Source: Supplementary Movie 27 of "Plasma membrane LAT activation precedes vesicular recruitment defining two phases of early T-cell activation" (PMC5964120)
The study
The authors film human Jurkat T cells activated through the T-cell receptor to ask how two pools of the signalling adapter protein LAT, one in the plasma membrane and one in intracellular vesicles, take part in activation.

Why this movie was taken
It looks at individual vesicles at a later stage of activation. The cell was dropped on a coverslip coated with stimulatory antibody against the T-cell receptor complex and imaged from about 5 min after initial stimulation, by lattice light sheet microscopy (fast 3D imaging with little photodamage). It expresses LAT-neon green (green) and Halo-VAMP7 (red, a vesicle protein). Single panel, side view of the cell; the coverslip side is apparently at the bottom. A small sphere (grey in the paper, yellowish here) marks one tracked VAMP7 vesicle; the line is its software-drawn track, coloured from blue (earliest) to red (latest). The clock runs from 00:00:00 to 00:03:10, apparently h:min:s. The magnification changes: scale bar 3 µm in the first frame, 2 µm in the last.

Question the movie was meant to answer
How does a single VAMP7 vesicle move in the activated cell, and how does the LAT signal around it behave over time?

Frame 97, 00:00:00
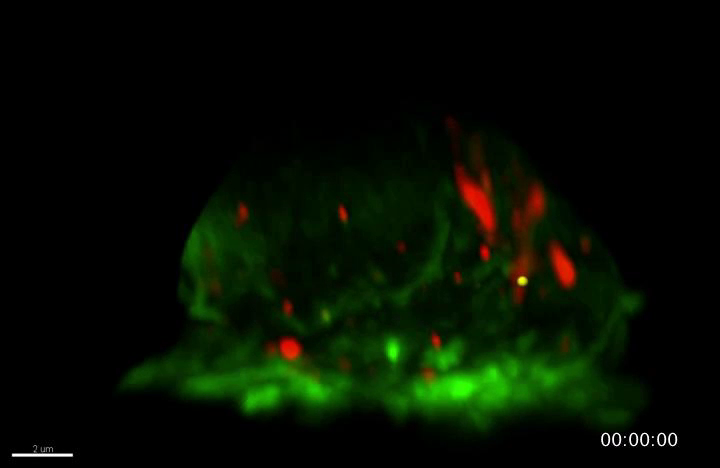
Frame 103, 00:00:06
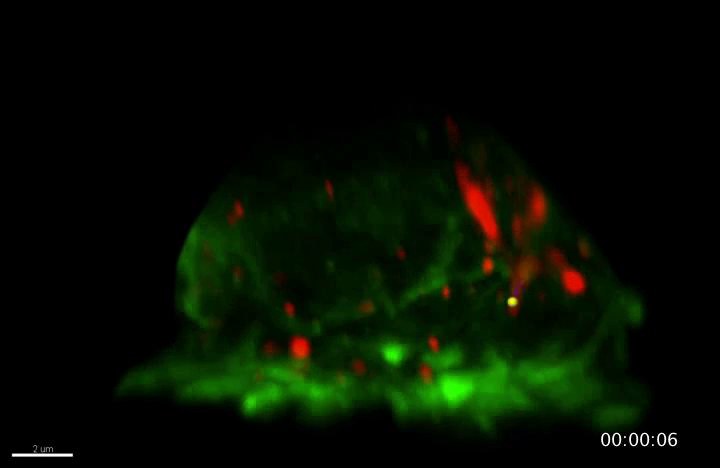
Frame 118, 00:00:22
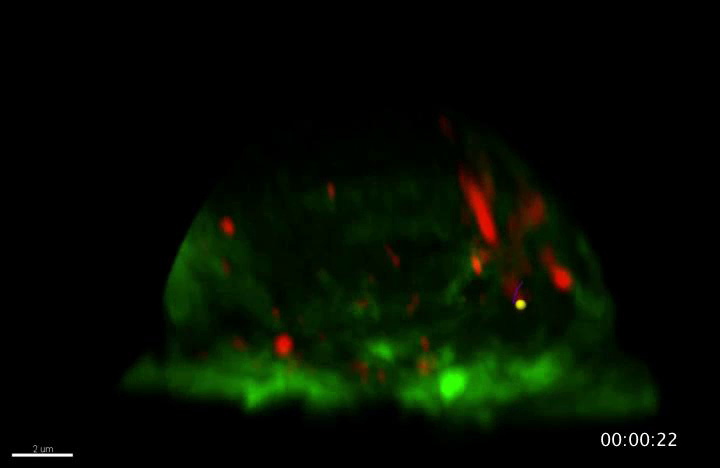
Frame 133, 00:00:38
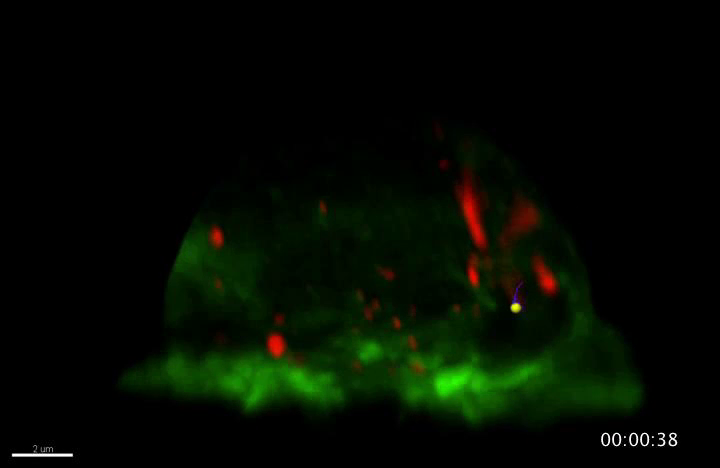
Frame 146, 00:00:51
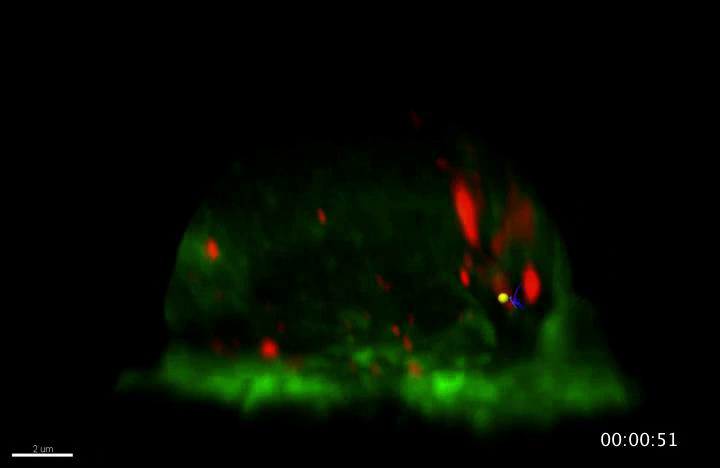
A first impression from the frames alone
Neighbouring VAMP7 compartments travel about as far and in the same direction as the tracked vesicle. Seen: judged roughly from the scale bar, the marked vesicle shifts about 3 µm inward and down. The large compartment shifts about 3.5 µm and the elongated one (following one of its two later bodies) just under 3 µm, along nearly the same direction. The marked vesicle and the large compartment end almost as far apart as they began. The top of the VAMP7 crowd moves much less, and a VAMP7 body at the distant contact slides the other way, so this is not whole-cell drift. Inference: the net approach may be collective, with the lower crowd carried by centrosome or organelle repositioning or by retraction of the flank, and individual jiggling added on top. The drawn track alone would suggest directed transport of one vesicle.

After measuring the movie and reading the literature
Two neighbours match the tracked vesicle's net journey
In one movie of one T cell, the two VAMP7 bodies beside the marked vesicle end up displaced in about the same direction and by a similar distance, but three other bodies on that side went down without going inward, and the vesicle took its own route and timing.

What could not be tested comes first: there are no 3D tracks, no labelled centrosome, microtubules or nucleus, and no random-neighbour comparison, and the finding was not tested in the 4 other movies opened. It concerns 1 cell in 1 movie.

The movie is presented as one VAMP7 vesicle travelling from the cell interior to the activated surface, where a LAT flare appears. The question is whether neighbours make the same journey. For the two named neighbours the net shifts do match. The marker moves 3.09 µm and the large compartment 3.55 µm, both at 52°; the elongated body moves 2.85 µm at 44°, or 2.32 µm at 63° if its other daughter is followed. Subtracting the mean of the large body and either daughter leaves 0.15-0.28 µm of a 2.74 µm averaged shift. The contact stays in place, so whole-cell drift is unlikely.

The claim should go no further than that. Of five right-side bodies with usable tracks, only these two moved inward with the marker; three descended 1.1-1.9 µm with no inward shift, two of them followed for only part of the movie. The two neighbours were also picked because they looked alike. The marker descends 1.29 µm in the first 66 s, when the large body descends 0.40 µm, and the large body catches up later. Step coupling with the large body is weak (r about 0.25) and absent with the elongated one. The marker's path is 11.4 µm against 7.1 µm for each neighbour.

The cause is untested. The right flank retracts by about 1.6-2.7 µm in the first 65-70 s, when much of the large body's inward shift occurs. But that body has not moved inward by about 20 s, its gap to the flank more than halves and then reopens, and most of its descent comes after retraction stops. Centrosome repositioning is a plausible inference. Independent runs from the same flank to the same floor remain a strong rival, and rotation in projection cannot be excluded. The marked object is also continuous with faint tubular VAMP7 material for part of the time.

The paper reports group recruitment of a VAMP7 pool, likely centrosome-associated, earlier in activation, and PMC4448150 shows granules delivered with a labelled centrosome. What remains new is small: in one late-stage movie, a drawn single-vesicle track has two neighbours with nearly the same net shift. That is a caution about reading the track as directed transport, not proof that it is carried. The LAT flare is not in question.

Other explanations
1) Independent runs toward the same contact from the same flank (about 35%). For: unmatched phases, weak or no step correlation, 3 of 5 bodies not moving inward; nocodazole arrests VAMP7 movement in the TIRF field (paper). Against: closeness of two net vectors, though these were selected.
2) Flank retraction alone (under 10%). For: overlap in time of the inward part. Against: changing gap and later descent.
3) Rigid drift (under 3%). Against: stable contact, bodies moving differently.
4) Cell rotation or depth movement in projection (about 10%, overlaps the others). Could give inward motion for some bodies and outward for others; cannot be excluded without 3D data.
5) Object identity (overlaps all). The marker sits at the end of faint tubular VAMP7 material in frames 217-243 and is separate later (Fig. 6a, t129-180); it may be a lobe of a larger compartment for part of the time. The elongated body splits and the result depends on the daughter chosen.

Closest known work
Nearest, opened in passages: PMC4448150. In cytotoxic T cells granules cluster at the moving centrosome and are delivered with it as a bolus, while the uropod retracts. Same: vesicles approaching a synapse as a group during shape change. Differs: labelled centrosome, lytic granules, target cells; centrosome mean 2.5 µm/min against about 1 µm/min net here.
PMC5964120 (source, opened): pooled VAMP7 recruitment early, other cell.
PMC6599081 (opened in passages): GMAP210 tethers LAT/VAMP7 vesicles to the Golgi and is recruited with LAT to the synapse; no vesicle-neighbour tracking in what I read.
Abstract only: PMC7759381 (organelle co-movement in frog egg cytoplasm), PMC6261991 (MTOC repositioning).
Left as new: only that, in this one late-stage movie, two neighbours of a vesicle shown as a single track have nearly the same net shift.

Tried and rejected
A check gave a falsely stationary large compartment, residuals of 1.3-1.95 µm and separation growing to over 3.5 µm; the tracker had jumped to a trailing body. Overlay checks and reseeding replaced those values; its flank values are kept. A check's crowd centroid moved (-0.55, +2.00) µm, mostly down, so it does not support a shared inward shift, and it includes bodies that brighten or enter the window. Cell-top descent depends on method: about 1.0 µm in a check (by 190 s) and 2.0 µm in a check, and bleaching contributes (mean red 5.25 to 3.13); not used as evidence. Zoom and repeated frames excluded as causes. Left-side tracks failed. Movie 4's centroid measure is rough because its pools mix across my dividing line.

